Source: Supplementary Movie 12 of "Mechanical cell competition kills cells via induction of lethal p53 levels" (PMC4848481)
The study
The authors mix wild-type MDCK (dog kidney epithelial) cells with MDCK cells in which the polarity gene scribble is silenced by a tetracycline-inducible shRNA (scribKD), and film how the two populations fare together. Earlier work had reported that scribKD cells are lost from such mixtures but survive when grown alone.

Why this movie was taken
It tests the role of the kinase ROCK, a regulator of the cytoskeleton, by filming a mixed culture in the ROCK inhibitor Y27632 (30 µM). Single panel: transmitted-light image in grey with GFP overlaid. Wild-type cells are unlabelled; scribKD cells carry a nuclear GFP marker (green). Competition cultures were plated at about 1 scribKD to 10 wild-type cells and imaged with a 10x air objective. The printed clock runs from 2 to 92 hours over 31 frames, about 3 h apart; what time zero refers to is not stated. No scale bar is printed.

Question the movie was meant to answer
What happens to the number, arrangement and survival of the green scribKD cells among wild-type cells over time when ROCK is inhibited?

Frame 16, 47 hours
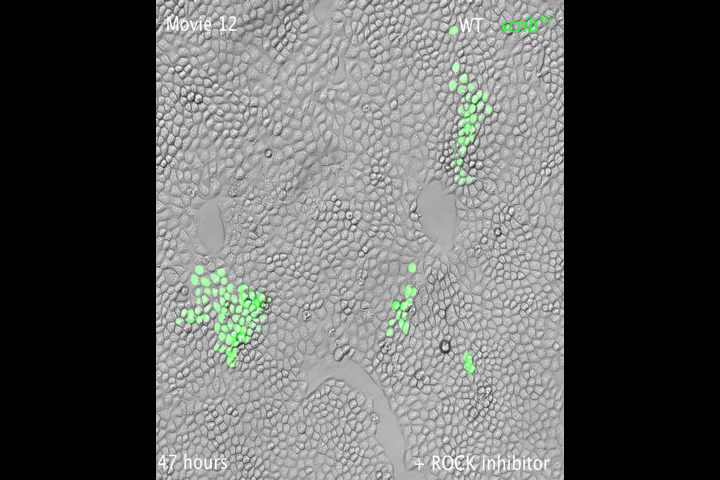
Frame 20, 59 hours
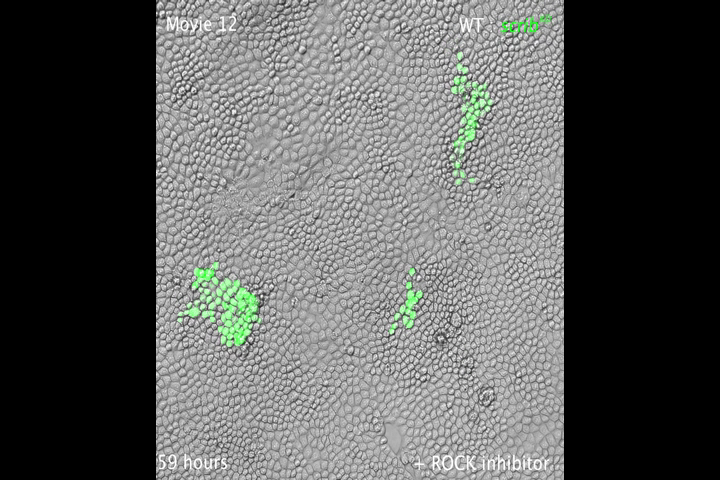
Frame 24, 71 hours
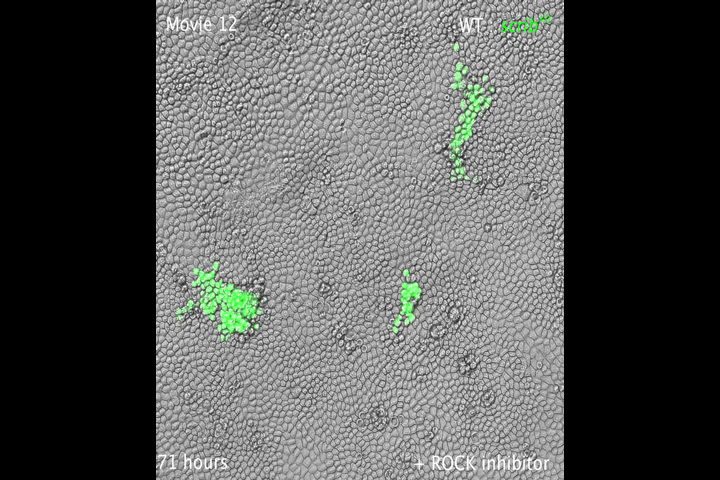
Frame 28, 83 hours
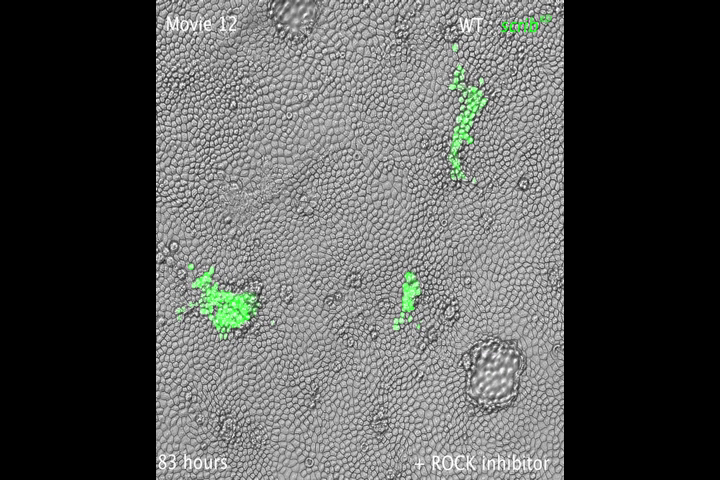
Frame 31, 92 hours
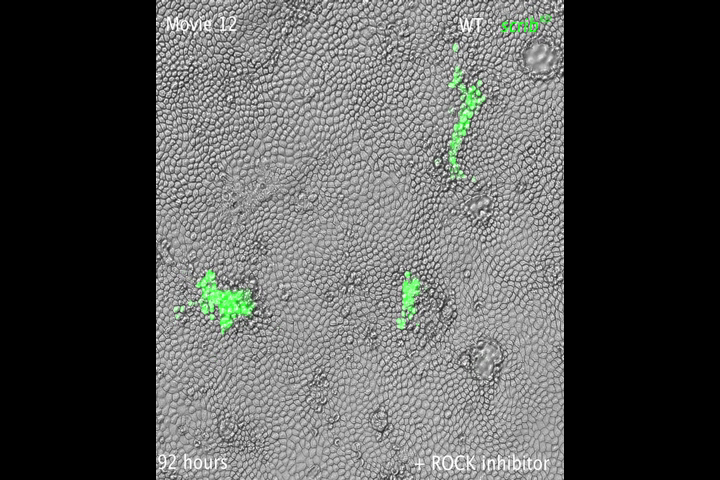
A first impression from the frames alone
A lasting rim of small, rounded, piled-up unlabelled cells forms against the scribKD border. Seen: from about 44 h unlabelled cells touching this border become small, dark-edged and rounded, while wild-type cells a few rows away stay flat. The rim lasts about 48 h and sits beside the part of the group that packs most. A purely passive squeeze of weak cells by a relaxed sheet would not obviously predict crowding on the winning side. Inference: wild-type cells may be drawn to and accumulate at the border (other work, as I recall it, proposes attraction of wild-type cells by scribKD cells), or both sides may be pushed together. Alternatively the rim may be dying scribKD cells that have lost GFP.

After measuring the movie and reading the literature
Crowded rim of unlabelled cells around mutant patches
With ROCK blocked, unlabelled cells beside two of three patches of scribble-silenced cells look smaller, rounder and darker-edged than cells elsewhere, but similar rims occur without the drug and nothing in the movie shows which cells they are or why they crowd.

Two limits come first. The movie cannot show whether the rim cells are wild type, because the green overlay is clipped and the early pile contains some green cells. And there is no matched culture without the drug, so any role of ROCK is untested.

What is seen is a collar of compact, dark-outlined, mostly unlabelled cells around the left clone from about 44 h. I compared each clone's rim with the same outline shifted over wild-type sheet. Dark edges exceeded 95% of shifted positions in all seven frames tested for the left and top clones, but in four of seven for the middle clone. Cells were small in six, six and two of seven frames. So the rim holds for two of three clones in one field. It is not limited to the upper right. At frame 15 the size difference was not yet clear, it peaked at frames 17-19, and it shrank as the whole sheet became as dense. A second measure of contrast no longer separated the left rim at frame 31.

The reader's own refutation test was whether wild-type/wild-type borders look the same. Where gaps in the sheet closed, cells were no darker or smaller than elsewhere, in any of five frames. The rim therefore belongs to the clone edge rather than to closing sheets in general, and this changed my first explanation.

Other movies show it does not depend on the drug. A rim surrounds the large competition-resistant clone in Movie 10 and, less consistently, clones in ordinary competition in Movie 1. Movie 7 is weak. It is absent around the p53-deficient scribKD clone in Movie 11. That pattern does not follow contact-induced migration, which the paper says the resistant line lacks and the p53-deficient line keeps. This argues against attraction, as does motion that was mostly no faster near the clone than far from it, although there was inward motion at frames 15-16 and three-hour steps make the test weak.

I favour mutual crowding at the edge of tightly packed clones (about 45%), with hidden or extruded scribKD cells a serious rival (about 30%). The cause remains inferred.

The source paper already suggests wild-type cells "piling up" and local compression at contact, and its Fig. 4m shows this movie without remarking on a rim. A later paper measured compression in wild-type winners beside a different loser. What remains is a modest extension: a lasting rim in one ROCK-inhibited field. Labelled wild-type nuclei, side views and an untreated twin would decide it.

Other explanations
(1) Dim, extruded or dying scribKD cells and debris at the edge: about 30% as the main cause, and a partial share is likely. For: dim green nuclei at borders and green fragments in the pile, clipped GFP, rim absent round the p53-/- clone, which is protected from elimination. Against: many rim cells look intact and flat-packed; the paper reports no appreciable death in this movie. (2) Wild-type cells drawn to scribKD cells: about 15%. For: no rim at wild-type seams; the paper's movement toward scribKD on contact; inward motion near the left clone at frames 15-16 (about +3 and +2 px per frame). Against: at most later intervals inward motion is small, changes sign and is no faster near than far (weak test at 3 h); rims occur with scribRES, and none with p53-/-, whereas the paper says scribRES lacks and p53-/- keeps contact migration. Local extra division of wild-type cells is included here and is untested. (3) Optical shadow of a raised clone: about 10%; could raise darkness but does not explain smaller cells at frames 17-19.

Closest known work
PMC4848481 (source, opened): same cells, proposes wild-type piling up and local compression at first contact without inhibitor. PMC12133594 (opened in passages): MDCK wild-type winners are under measured compression beside E-cadherin knockout losers, switching from tension on collision; same principle of pressure on the winning side, different losers, no ROCK-inhibited scribKD rim in the passages read. PMC8137148 (opened in passages): same wild-type/scribKD pair, models density and death, and says winner division appears favoured near many losers (citing Bove 2017, not opened). The attraction paper recalled by the first reader was not found. What is left as new: only that a lasting rim is visible at 2 of 3 clones in one ROCK-inhibited field.

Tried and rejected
My earlier idea that simple closure of growing sheets makes the rim: rejected, since wild-type/wild-type seams show none in 0 of 5 frames. Raw texture against distance: overlaps wild-type patches, replaced by shifted outlines. Faint-GFP search for hidden scribKD cells: uninformative because of clipping. Patch-matching flow: inconclusive at 3 h intervals. First segmentation run returned nothing. A 4-cell green clump appears apart from the middle clone at frame 14; probably detached or floating, a separate matter. Not possible here: wild-type label, caspase, side view, force map, matched no-inhibitor movie.

